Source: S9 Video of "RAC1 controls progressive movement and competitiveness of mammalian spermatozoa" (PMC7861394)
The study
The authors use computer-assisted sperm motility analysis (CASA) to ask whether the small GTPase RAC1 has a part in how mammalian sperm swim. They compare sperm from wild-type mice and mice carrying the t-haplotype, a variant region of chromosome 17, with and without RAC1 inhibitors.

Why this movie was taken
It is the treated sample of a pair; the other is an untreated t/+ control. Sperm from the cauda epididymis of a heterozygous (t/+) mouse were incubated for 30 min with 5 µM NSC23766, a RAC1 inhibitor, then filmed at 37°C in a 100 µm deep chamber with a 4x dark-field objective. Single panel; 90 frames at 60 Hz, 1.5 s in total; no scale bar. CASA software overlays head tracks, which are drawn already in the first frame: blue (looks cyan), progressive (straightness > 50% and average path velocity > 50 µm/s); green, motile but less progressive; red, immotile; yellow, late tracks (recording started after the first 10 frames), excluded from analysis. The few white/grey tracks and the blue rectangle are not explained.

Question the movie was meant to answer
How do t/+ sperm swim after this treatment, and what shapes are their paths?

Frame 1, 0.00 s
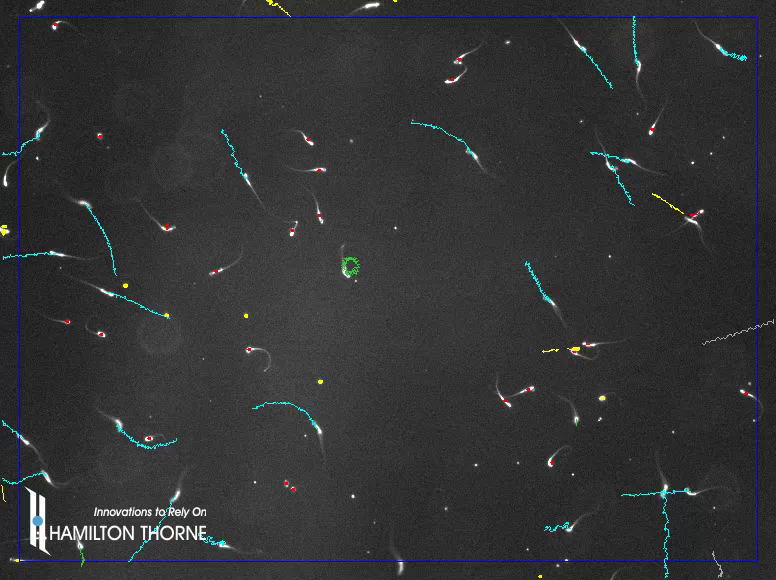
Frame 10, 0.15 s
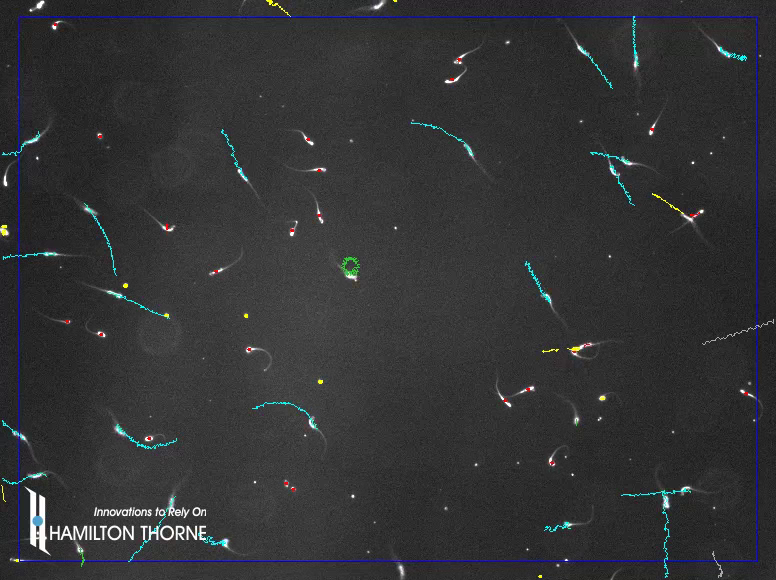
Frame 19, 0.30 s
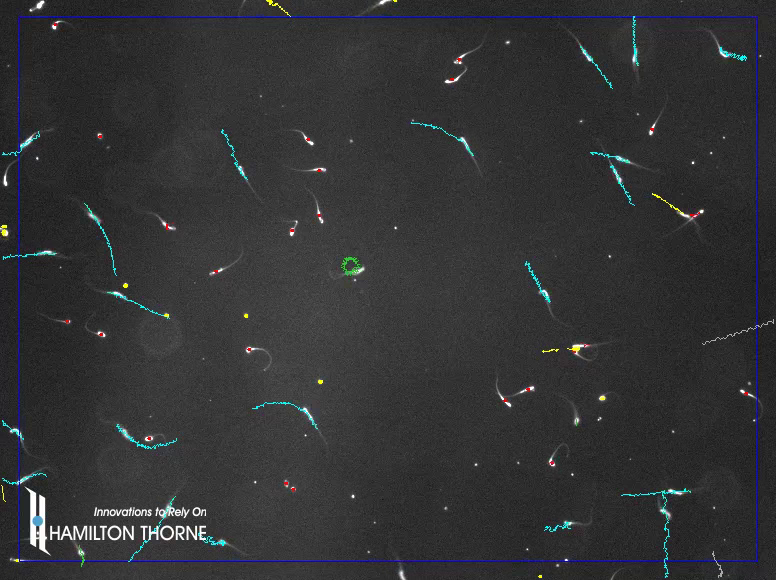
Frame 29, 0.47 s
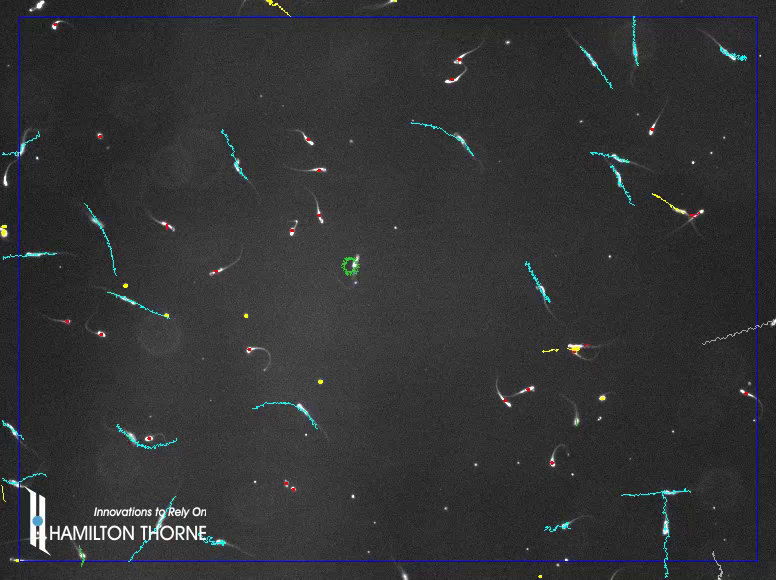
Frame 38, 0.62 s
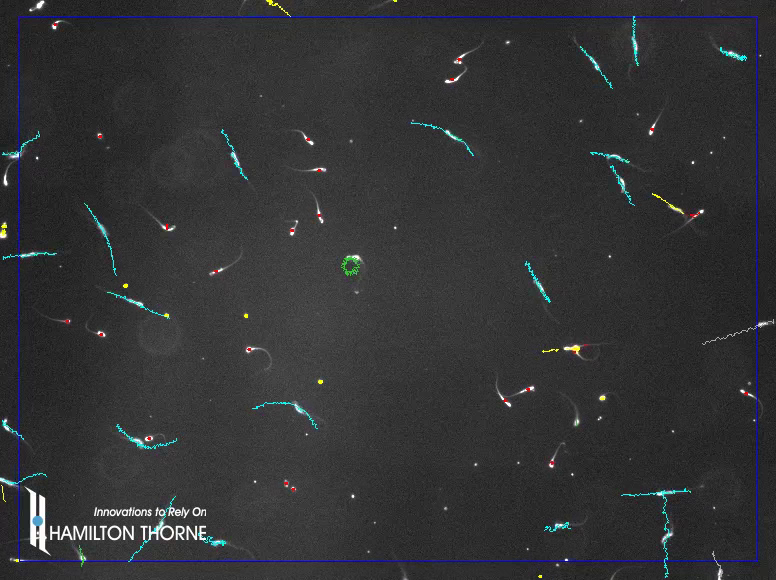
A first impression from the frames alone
The circler travels round its ring about as fast as a progressive sperm advances, so its defect looks like steering rather than thrust. Seen: the ring is roughly 6-9 contact-sheet pixels across and takes about 1.2 s per turn, giving a path speed of about 16-23 pixels/s. The left-centre progressive sperm nets about 34 pixels in 1.5 s, about 23 pixels/s. These are eye estimates with large error. Inference: motor output is near normal, and strong beat asymmetry or lack of rolling turns it into zero net distance. CASA scores both losses of thrust and losses of steering as less progressive, so a drug acting on steering alone could raise the progressive count without changing power. If RAC1 activity biases the beat, this cell may be one the inhibitor did not correct.

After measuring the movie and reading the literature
One circling sperm swims near normal speed
One drug-treated sperm goes round a tiny ring at about the typical path speed of straight-swimming sperm in its field, which fits the paper's own idea of faulty steering, but the two closed-loop sperm in an untreated sample are clearly slower, so this is not shown for circling sperm in general.

What could not be tested comes first. This cell's genotype, its rolling, its beat waveform and its force are all out of reach at 4x and 60 Hz. And the one wider test that could be run went against a general rule: of four tracks completing a loop in five movies, only this one reaches the median speed of progressive cells in its field. Two in untreated t/+ sperm (S6) are below the slowest of 12 progressive cells, and the fourth, in t/t, has nothing to be compared with and is not a clean ring.

For the single cell the reader's observation holds. It rounds a ring of radius 8.0 px in 1.21 s, about 42 px/s; averaged-path speed is 38-45 across smoothing windows, and the CASA ring agrees. The left-centre straight swimmers run at 49-55, and 15 progressive tracks have a median of 43 and range of 28-76. By centroid the circler is 10-30% slower than the left-centre cells; by front tip it equals them; and it slows by about a quarter during the record. The head advances almost wholly along its own axis, unlike an in-place wriggler in the same field, whose axial speed is zero. Thus turning, not a large loss of speed, accounts for its missing headway. Saying that its thrust or motor output is normal goes beyond the data. One-sided beating without rolling is the likely cause by comparison with published mouse sperm, not something seen here; loose attachment is not excluded.

The idea belongs to the source paper. Its Discussion assigns Rho signalling and SMOK to 'steering' and other pathways to generating motion. Its S1 Table shows the population version: 5 uM inhibitor leaves curvilinear velocity of t/+ sperm unchanged (152 to 157 um/s), lifts average-path velocity slightly (74 to 79), and raises straightness from 72 to 84%. t/t sperm gain straightness without speed. But t/t sperm are much slower than wild type and high inhibitor slows wild type, so RAC1 disturbance is not purely a steering fault. KIF9-lacking sperm circle and are slower, which matches the S6 cells better than this one.

Whether this is a cell the drug failed to correct cannot be told: less progressive cells after treatment were half + and half t. Observation confirmed for one cell; interpretation already in print and only partly borne out; low interest.

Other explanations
1. Both steering and speed moderately reduced (about 40%, compatible with the main reading). For: centroid 39-45 against 48-55 in left-centre cells; S6 looping cells at 30 against median 44.5. Against: tip speed 55 and mid-range rank among 15.
2. Loose attachment, with the head orbiting by pivoting (about 20%). For: the ring is smaller than the visible cell, and tethered non-rolling mouse sperm spin. Against: those attach at the head base, whereas here the whole head and midpiece travels round along its axis and the tail is carried round. Attachment elsewhere is not excluded.
3. Head swing inflating path speed (about 5%). Against: omega x r, four smoothing windows, axial speed and CASA ring agree on about 38-45; the wriggler control gives 0 axial.
4. Debris collision (<5%). A bright particle is displaced about 10 px between frames 19 and 43 as the cell passes, but turning precedes and outlasts it.
5. RAC1-specific cause: cannot tell. Mouse sperm circle without any RAC1 manipulation.

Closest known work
Nearest: PMC7861394 (source, opened): same steering idea and population evidence. Left as new: one cell's path speed, which adds no principle.
PMC4354980 Babcock 2014 (opened, passages): non-rolling mouse sperm swim circles set by orientation and waveform asymmetry; same behaviour and likely mechanism, no RAC1 or t-haplotype; the passages read give no circler-versus-straight speed comparison.
PMC7136151 KIF9 (opened, passages): knockout mouse sperm circle with one-sided bending, same CASA cut; there VAP, VSL and VCL all fall, so circling with reduced speed is known.
PMC9508062 (opened, passages): +/t genotype explains straight-line velocity, straightness and linearity but not path velocity or track speed across all sperm; its fastest quartile from +/t males was, however, slower along the path too.
PMC8387022, PMC8249298: abstracts only; rolling permits progress with an asymmetric beat, and planar asymmetric beats give circles.

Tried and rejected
Generalising from this cell: rejected, 1 of 4 automatic full-lap tracks reaches a progressive median. S7 full-lap track rejected as a circler after viewing. VCL as a thrust measure: rejected, a stationary wriggler scores 99. Beat frequency from head angle: rejected, low spectral concentration. Automatic track of the circler (86 points) replaced by ROI tracking. S6 axial/lateral ROI figures not relied on: neighbours intrude. um/s not given: no scale bar. First crop missed the cell. My first report said several S6 green cells match progressive cells; narrowed: 6 of 11 reach the slow end, none the median.

